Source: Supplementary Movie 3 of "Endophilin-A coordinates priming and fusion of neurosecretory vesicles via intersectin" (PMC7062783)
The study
The authors culture adrenal chromaffin cells from newborn mice lacking endophilins, proteins known as endocytic adaptors, and test what these proteins do in vesicle release and membrane retrieval.

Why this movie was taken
It is the littermate-control example in a membrane-uptake assay. The cell is endophilin KOWTKO: it lacks endophilins 1 and 3 but keeps endophilin 2. The red signal is mCLING-Atto647, a dye that binds the plasma membrane and is used to follow membrane uptake in live cells. Cells were stained for about 1 min, rapidly washed, and imaged live at 37 °C by spinning disk confocal, in one plane through the middle of the cell. One cell, one panel. The legend says filming began 30 s after dye addition and lasted 8 min (the methods say up to 8 min after addition); 80 frames, so about 6 s apart if evenly spaced. No high-potassium stimulation is mentioned for this movie. No clock or scale bar.

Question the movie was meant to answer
Where is the membrane dye in a control cell over these minutes, and does its distribution change, how and when?

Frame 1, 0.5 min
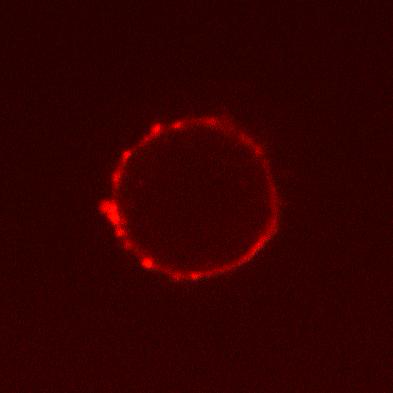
A chromaffin cell secretes catecholamines by fusing dense-core vesicles with its plasma membrane, so it must keep retrieving membrane to hold its surface area steady. In other work, endophilins assist this retrieval: their BAR domain binds and bends membrane, while their SH3 domain recruits dynamin and synaptojanin for scission and uncoating. This control cell has only endophilin 2. mCLING inserts into the outer leaflet and does not readily cross the bilayer, so dye reaching the interior should report membrane carried in by endocytosis. With no stimulation mentioned, the movie probably probes resting uptake.

At this first time point nearly all the labelled membrane is still at the surface. The plasma membrane forms a continuous ring around a dark interior, which also argues that the cell is intact, since a leaky one would let dye flood onto internal membranes. At most, one or two barely detectable spots lie inside, too faint to call endosomes. The surface is uneven: one side is smooth, while the other carries bright puncta and a large clump projecting outward. These are probably folds, microvilli or a small bleb stacking extra membrane, or adhering dye-rich debris; puncta on the ring could also include forming endocytic pits, which this resolution cannot separate from folds.

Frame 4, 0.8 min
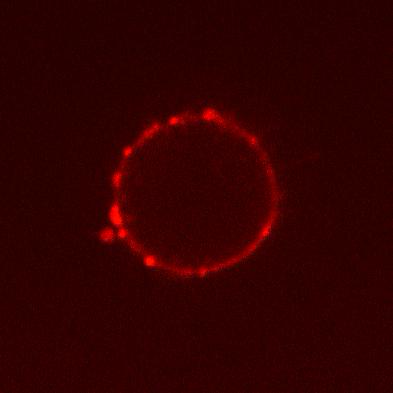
The surface membrane is mobile, but the cell has not yet moved a detectable amount of dye inward. Over about 18 s, the outer part of the labelled clump swings along the cell edge by roughly a sixth of a cell diameter. It ends as a round body beside the membrane, while the clump's base stays put. This favours a bleb, a folded protrusion or loosely attached membrane debris pivoting on a tether over a rigid fold. A stalk outside the optical plane could still connect it, so this is not evidence of shedding, and its outward position rules it out as uptake.

Most puncta on the ring keep their places, and one on the far side of the cell strengthens. Such persistence suits folds or microvilli better than single pits, which would probably be too small to look this bright. The faint interior spots noted earlier have faded or left the plane. A weak haze just inside the clump's base could be early uptake, but out-of-focus folded membrane would look the same.

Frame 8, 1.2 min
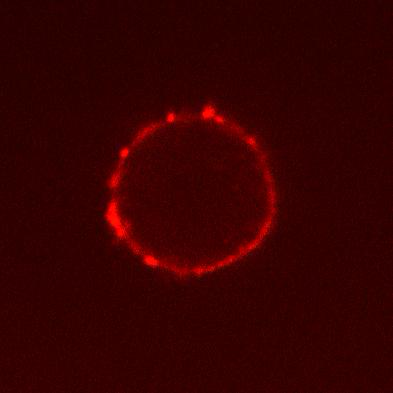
The cell is still rearranging membrane at its surface, with no convincing delivery of dye to the interior. The round body beside the cell moves back toward the clump's base over about 12 s, touches it, and is gone as a separate object one frame later. The base and its neighbouring punctum then join into one patch lying along the membrane. This return could be a tethered bleb or protrusion being drawn in, probably by cortical actomyosin. However, the mCLING signal of the whole sector falls by about an eighth as the body vanishes and the patch gains little, so the body may instead have swung out of the optical plane; neither reading is endocytosis.

Elsewhere, one large punctum resolves into a bigger outward part and a smaller neighbour on the ring, as a shifting fold or microvillus cluster would. Two faint specks recur in the right-hand and upper-right interior, just above noise, too weak to call endosomes. At 1.2 min ring and interior brighten together by about 15% in a single frame, which points to illumination or focus rather than uptake.

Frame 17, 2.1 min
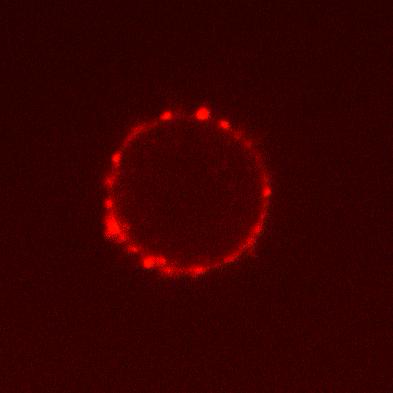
The cell's surface membrane is becoming patchier, and the first plausible, still faint, internal signal appears. mCLING gathers into puncta along the side that was smooth: one appears at the cell's edge by about 1.8 min and strengthens by 2.1 min, while the membrane nearby becomes beaded. Probably folds or microvilli are forming or moving into the plane; clustered endocytic sites are possible, but these spots have not left the surface. The two neighbouring puncta on the opposite, upper edge drift apart, so such structures can slide along the membrane.

Beside the lower punctum, a second spot emerges over the last 20 s, slightly inside the line of the membrane. It could be an invagination or a new endosome, though a fold tilted into the plane would look similar. Deeper inside, a weak patch in the upper right, more than a quarter of a cell diameter from the membrane at first, is present in most frames from 1.3 min onward and drifts slowly outward. That persistence and depth make noise or a surface fold unlikely and early uptake plausible, although a patch so faint cannot be resolved as a vesicle. Nearly all the dye nevertheless remains at the surface.

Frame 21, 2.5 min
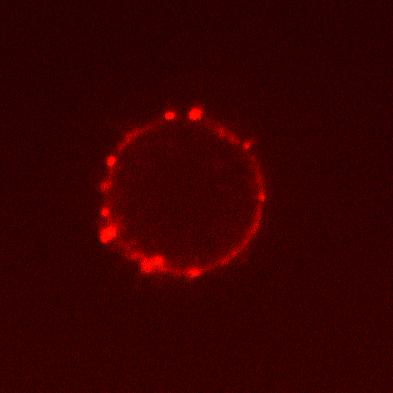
The cell is still remodelling its surface faster than it internalises detectable dye. At the upper edge, one mCLING-rich punctum slides along the membrane, then fades, while another strengthens farther along; the largest punctum meanwhile moves back toward its other neighbour, closing about a quarter of the gap. Structures that slide and reverse within tens of seconds suggest motile folds or microvilli, probably moved by cortical actin or membrane flow, although rotation through the optical plane could contribute.

The spread-out clump condenses over about 18 s into a compact body at the outer edge, and much of the haze on its inner side thins. That haze was therefore probably folded or out-of-focus membrane rather than accumulating endosomes. The beading noted at 2.1 min also smooths out, so it was transient. The spot beside the lower punctum brightens and joins it, which weakens my endosome reading: it has not moved inward. The weak upper-right patch holds its place until about 2.4 min and is then lost, without brightening, as a faint endosome leaving the plane might; uptake remains unproven at 2.5 min.

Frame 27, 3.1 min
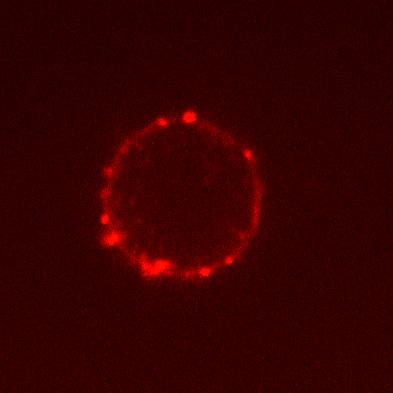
The cell's labelled surface shifts largely as a sheet over this half-minute. Puncta along the top, left and bottom edges slide anticlockwise together, mostly keeping their order, while the one at the upper right moves the opposite way. Simple rotation of a rigid cell in the plane cannot explain both directions; rolling or tilting combined with cortical flow might. Some of the earlier sliding may therefore have been shared surface motion rather than each fold moving on its own. The right-hand punctum fades, and another emerges near the bottom from about 2.7 min and persists, as membrane folds turning through the plane would.

A faint thin process projects outward from the lower clump around 2.9 to 3.0 min, then is lost, suggesting that some of this mCLING-rich membrane belongs to protrusions. The clumps also spread slightly inward. Inside, a faint lower-left spot, a little under a fifth of a cell diameter from the membrane, holds the same place in the cell from about 2.7 min and slowly strengthens. That persistence makes it a candidate early endosome, unlike the fleeting specks around it, but I cannot see it leave the surface. The dye remains overwhelmingly on the plasma membrane.

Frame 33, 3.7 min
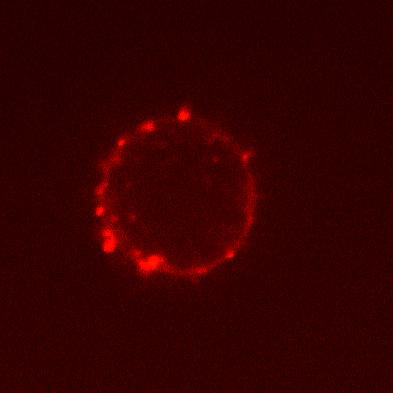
The control cell now shows its most convincing internal mCLING signal so far, consistent with slow resting uptake. The lower-left spot, a little under a fifth of a cell diameter inside the membrane, brightens in place between 3.1 and 3.4 min, to more than twice its earlier contrast, and stays there through 3.7 min. In a plane through the cell's middle, an object that deep is probably an endosome gaining label or settling into focus; a deep infolding is possible, and I cannot see it leave the membrane. A second spot lies closer to the surface beside it, and a fainter one holds its place farther up the left side. Another appears inside the upper right only at 3.7 min, so that one is less secure.

The shared anticlockwise surface motion has not continued: the two top puncta separate while those on the left shift slightly the other way. One mCLING-rich clump elongates into two lobes, suggesting refolding. The beaded strand at the top at 3.4 min is probably passing debris, since faint bodies appear outside the cell just before and after it.

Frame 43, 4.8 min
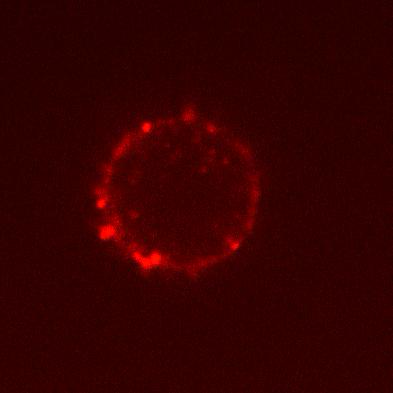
The control cell now holds several mCLING-labelled internal spots, the clearest sign yet that it is taking in surface membrane at rest: the number resolved in the plane, well inside the membrane, rises from about three per frame to about seven. The lower-left spot has kept nearly the same place for about two minutes, as an endosome held in the cytoplasm might. The upper-right spot I called less secure is present in each frame from 3.7 to about 4.2 min and shifts outward, from about a sixth to a tenth of a cell diameter from the membrane. From about 4.4 min a loose group of small spots lies in that region, the deepest more than a quarter of a cell diameter inside. That depth makes surface folds an unlikely source. I cannot trace any spot back to the membrane, so some may be endosomes drifting into the plane rather than newly formed. A spot inside the lower right is brightest at about 4.5 min and does not persist separately.

Most dye remains on the plasma membrane, where folds keep rearranging: the upper-right punctum is lost, the top one dims, and a neighbour strengthens. Labelled fragments outside the cell at 4.0 and 4.2 min support passing debris.

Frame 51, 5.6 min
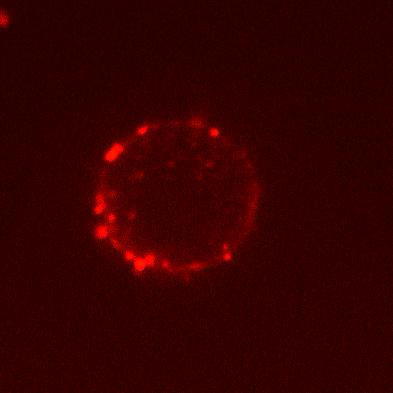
The control cell keeps its small internal pool of mCLING-labelled membrane, but the pool does not grow clearly over this interval: about eight spots are resolved in the plane throughout. The lower-left spot stays almost in place and has now been present for almost three minutes, strengthening the reading of a slow or tethered endosome. A second spot, inside the upper left, persists from 4.9 min onward and settles slightly deeper. The upper-right group fades around 5.1 to 5.2 min, then two or three spots are visible again by 5.6 min, as endosomes moving in and out of the plane would appear.

The larger change is at the surface, where a diffuse upper-left stretch condenses into a dense, elongated patch and the lower-left clump resolves into separate beads, probably as folds gather. On the left, a spot sharpens just inside two puncta, but those puncta may be protrusions and the spot may lie on the membrane itself. At the lower right, a small spot holds position while its brighter neighbour slides along the edge; this could be a near-surface endosome or a fold. Scission is not seen, and most dye remains on the plasma membrane.

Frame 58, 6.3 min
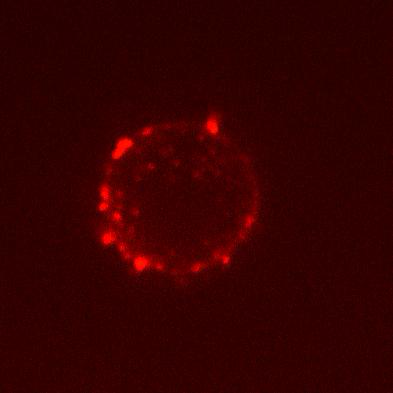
The control cell shows a modestly fuller set of mCLING-labelled internal spots by the end of this interval, consistent with slow resting uptake. The lower-left spot, now present for about three and a half minutes, remains a good endosome candidate. Between 6.0 and 6.2 min the upper-left spot shifts by about 7% of a cell diameter and nearly doubles in contrast, while the nearby surface patch and the lower-left spot hardly move. The whole cell drifting cannot explain this; either the endosome moved within the cytoplasm or a neighbouring one came into the plane. The upper-right group dims around 6.0 to 6.2 min, then several weak spots appear across the upper interior at 6.3 min. That sudden return suggests movement into the plane as much as new endocytosis.

At the surface, a diffuse fold or protrusion moves along the upper edge toward a punctum, and by 6.3 min they form one outward-projecting body. The lower-left beads also recombine, so their separation was transient. At the lower right, the small spot moves along the edge after all, favouring a fold over a near-surface endosome. Most dye remains on the plasma membrane.

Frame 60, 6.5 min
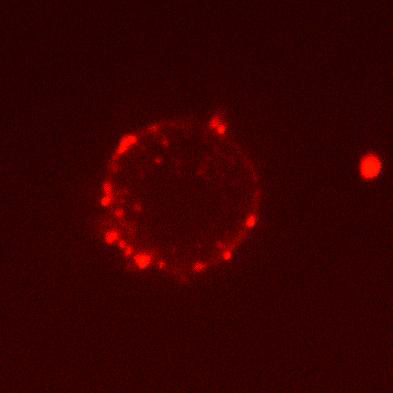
The control cell keeps its small internal pool of mCLING-labelled membrane over these 12 s, with no clear new uptake. The upper-left and lower-left spots persist, but both shift in the same direction as the neighbouring surface puncta, so most of their motion is probably the whole cell drifting and turning slightly rather than motors carrying endosomes. A hazy signal nearer the upper-left membrane sharpens into a distinct spot, as an endosome entering the plane would. The upper-right group fades to one or two weak patches, so the fuller set at 6.3 min was partly transient.

At the surface, the outward-projecting body at the top resolves into two lobes, so it was a cluster of folds or protrusions rather than one fused structure. At the lower right, a weak spot separates slightly inward from its punctum, but is too close to tell from a fold.

The large labelled body that appears away from the cell is probably floating membrane debris: no connection or departure from this cell is visible.

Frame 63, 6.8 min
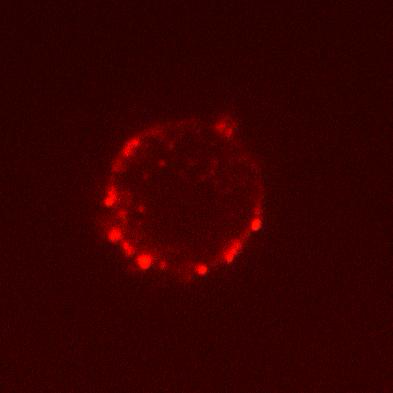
The control cell again takes in no clearly new membrane over these 18 s; its small internal mCLING pool persists while surface folds rearrange. The lower-left spot, and the deeper of the two upper-left spots, move by only a few hundredths of a cell diameter, in the same direction as puncta on both sides of the cell. That supports whole-cell drift rather than motor-driven transport. The shallower upper-left spot dims, while a weak spot appears deeper on that side and several return in the upper-right group, probably endosomes passing through the plane.

At the lower right, the slightly inward spot is no longer separate by 6.6 min, and the membrane beside its punctum then thickens into an elongated, mCLING-rich patch. This fits a fold spreading along the edge better than an endosome. The top cluster and upper-left patch dim, probably by tilting out of focus. The large outside body is gone by 6.6 min, as drifting debris would be.

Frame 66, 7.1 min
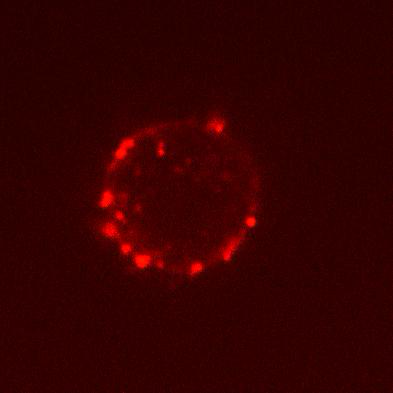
The control cell probably rearranges membrane it has already taken in, rather than visibly pinching off new endosomes. In the upper left, the deeper mCLING spot is lost from its position within about 6 s, while a brighter one appears nearer the surface, a little under a fifth of a cell diameter inside. The deeper endosome may have moved outward and met the shallower one, but the new spot carries about half as much signal again as both had together, and it keeps gaining. A simple merger is therefore not enough: labelled membrane must also have come into the plane, either a brighter endosome or part of a folded membrane. A faint strand reaches from this spot toward the membrane at 7.0 min, and by 7.1 min it resolves into two touching lobes. Paired endosomes or a tubular endosome would look like this; a deep infolding still joined to the surface is also possible.

The lower-left spot persists but is dim, and the upper-right group thins again. The spot just inside the left puncta sharpens, still ambiguous with folded surface. The upper and right-hand puncta shift left more than the lower ones, so the cell probably drifts and turns slightly. Most dye remains on the plasma membrane.

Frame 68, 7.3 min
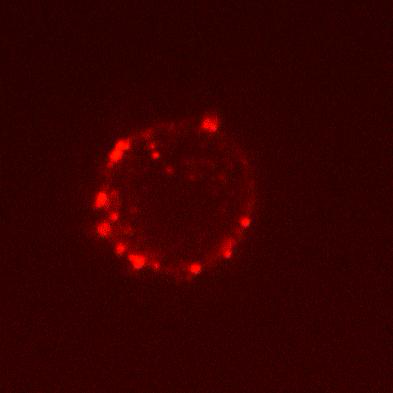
The control cell's internal mCLING pool becomes better resolved without clearly growing. The two touching lobes in the upper left separate within about 6 s into distinct spots, the deeper one brighter, and then stay about the same distance apart. That favours two neighbouring endosomes over a single tubule, although a thin unresolved link is still possible. Both shift much as the nearby surface patch does, so they are probably carried along with the drifting cell.

Deeper in, another spot sharpens by 7.3 min. It joins the pair and one or two weaker spots in a loose row running inward from the membrane. Endosomes lined up along a microtubule might look like this, but I see no travel along the row, and weak spots here have come and gone before. The lower-left spot is now barely visible.

At the lower right, the elongated surface patch condenses toward its lower end, consistent with a fold reshaping. No scission is visible, and most dye remains on the plasma membrane.

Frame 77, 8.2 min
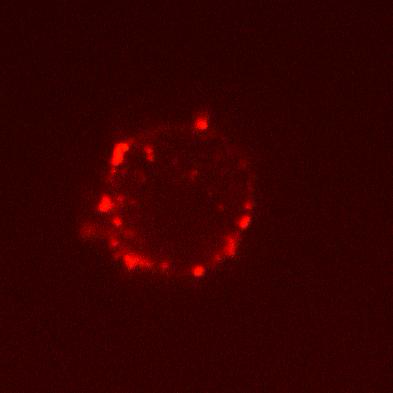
The control cell keeps a small internal pool of mCLING-labelled membrane, with no sustained growth. The upper-left pair stays sharp and separate through 8.0 min, with its axis turning slightly, as two neighbouring or loosely linked endosomes might. At 8.1 and 8.2 min the two draw close and blur into one elongated body, but two peaks can still be told apart, so contact or overlap in the plane is likelier than fusion. The row I described at 7.3 min loses its clearest member slowly: the deeper spot drops to under half its peak by 7.6 min, lingers faintly to about 8.0 min and is then gone. Another spot, deep in the upper interior, holds from about 7.4 min onward, as an endosome kept in place would.

The clearest motion is at the left surface. A punctum shifts along the edge, swings outward by 8.0 min, then becomes a diffuse body outside the cell, while the spot just inside it barely moves. This favours a mobile protrusion or tethered bleb, with the inner spot lying on or near the membrane rather than being a secure endosome. On the right, a small new punctum persists from 7.8 min. Most dye remains at the surface.

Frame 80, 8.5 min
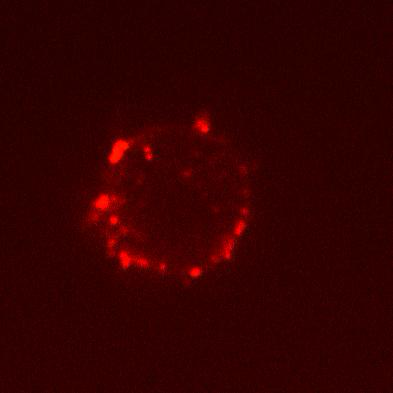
The control cell ends with a small, stable pool of mCLING-labelled membrane inside and no visible new scission. The upper-left pair shows two touching lobes through 8.5 min, never a single peak, so it has not fused; two adjoining or linked endosomes remain likely. A weak spot about a third of a cell diameter inside the upper membrane persists throughout, shifting slightly left with the surface puncta. It is too deep for an ordinary surface fold and is probably an endosome carried with the drifting cell.

The diffuse outside body spreads at 8.3 min into a haze reaching the cell edge, and by 8.5 min a compact body lies against the large left punctum. A tethered protrusion or bleb would do this, though loose debris could also drift back.

Over the eight minutes, a continuous surface ring has become bright puncta joined by faint membrane, while resolved interior spots have gone from almost none, through a weak patch at 1.3 min and a steady spot by about 3 min, to a plateau of seven to nine per frame after about 5 min. This fits slow resting uptake plus surface remodelling; bleaching or dye loss may also explain the fainter ring.

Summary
A chromaffin cell balances the membrane added by vesicle fusion by retrieving membrane through endocytosis. mCLING inserts into the outer leaflet, so dye reaching the interior should report that retrieval. At 0.5 min, the control cell's dye lies almost entirely in a continuous surface ring with a few puncta and one large clump. Until about 3 min, the surface rearranges: puncta slide, fade and merge, and a round body swings beside the cell, probably on folds, microvilli or blebs. Inside there is only a weak upper-right patch, persisting from 1.3 to about 2.4 min.

From 2.7 min a faint lower-left spot holds its place, brightening by 3.4 min. Spots resolved well inside the membrane then rise from about three per frame at 3.2 to 3.7 min to seven by 4.8 min, mostly upper and left, and level off at seven to nine, partly as spots cross the optical plane. An upper-left pair resolves at 7.1 min and remains at 8.5 min. By then the ring has become bright puncta joined by faint membrane. No scission is visible.

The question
The movie answers this partly. Its clear answer is that dye stays mostly at the plasma membrane throughout, while its distribution there changes from a continuous to a punctate ring: unevenness around the ring barely changes until 2.5 min, then rises by nearly half by 5 min and further to the end. A minor internal pool is suggested from 1.3 min, convincing by 3.4 min and full-sized by about 5 min, consistent with slow resting endocytosis. Several spots are too deep for ordinary folds, but none is followed from the surface, so the route, rate and size of uptake remain uncertain. One plane misses most of the cell, and one control cell cannot show what endophilins contribute.

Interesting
1. The labelled surface breaks into puncta while the cell's cross-section shrinks after 2.5 min, by about 9% in diameter. Shrinkage could fold excess membrane, but focus drift, bleaching or dye loss and clustering could contribute. The paper's example cell lacking all endophilins (Supplementary Movie 4) also becomes punctate and narrows by about 5%, so this change need not depend on endophilin. I am confident of the patchiness, not its cause. Z-stacks with a second membrane marker, volume measurement and actin perturbation would test it.

2. The candidate endosomes lie mostly in the upper and left interior, while the lower-right interior stays nearly dark. The nucleus may exclude them, or uptake may be polarised. Confidence is moderate, since only one plane is seen. Nuclear and microtubule labels in z-stacks, with nocodazole, would separate these.

3. Two upper-left spots stay paired for over a minute, drawing together and apart without becoming one. They appear with more signal than the two spots seen there before, so merging alone does not explain them. They may be tethered endosomes, a tubule, or a deep infolding still joined to the surface, which would matter if scission were slow. Confidence is low. Quenching surface dye with an impermeant agent, or correlative electron microscopy, would decide.

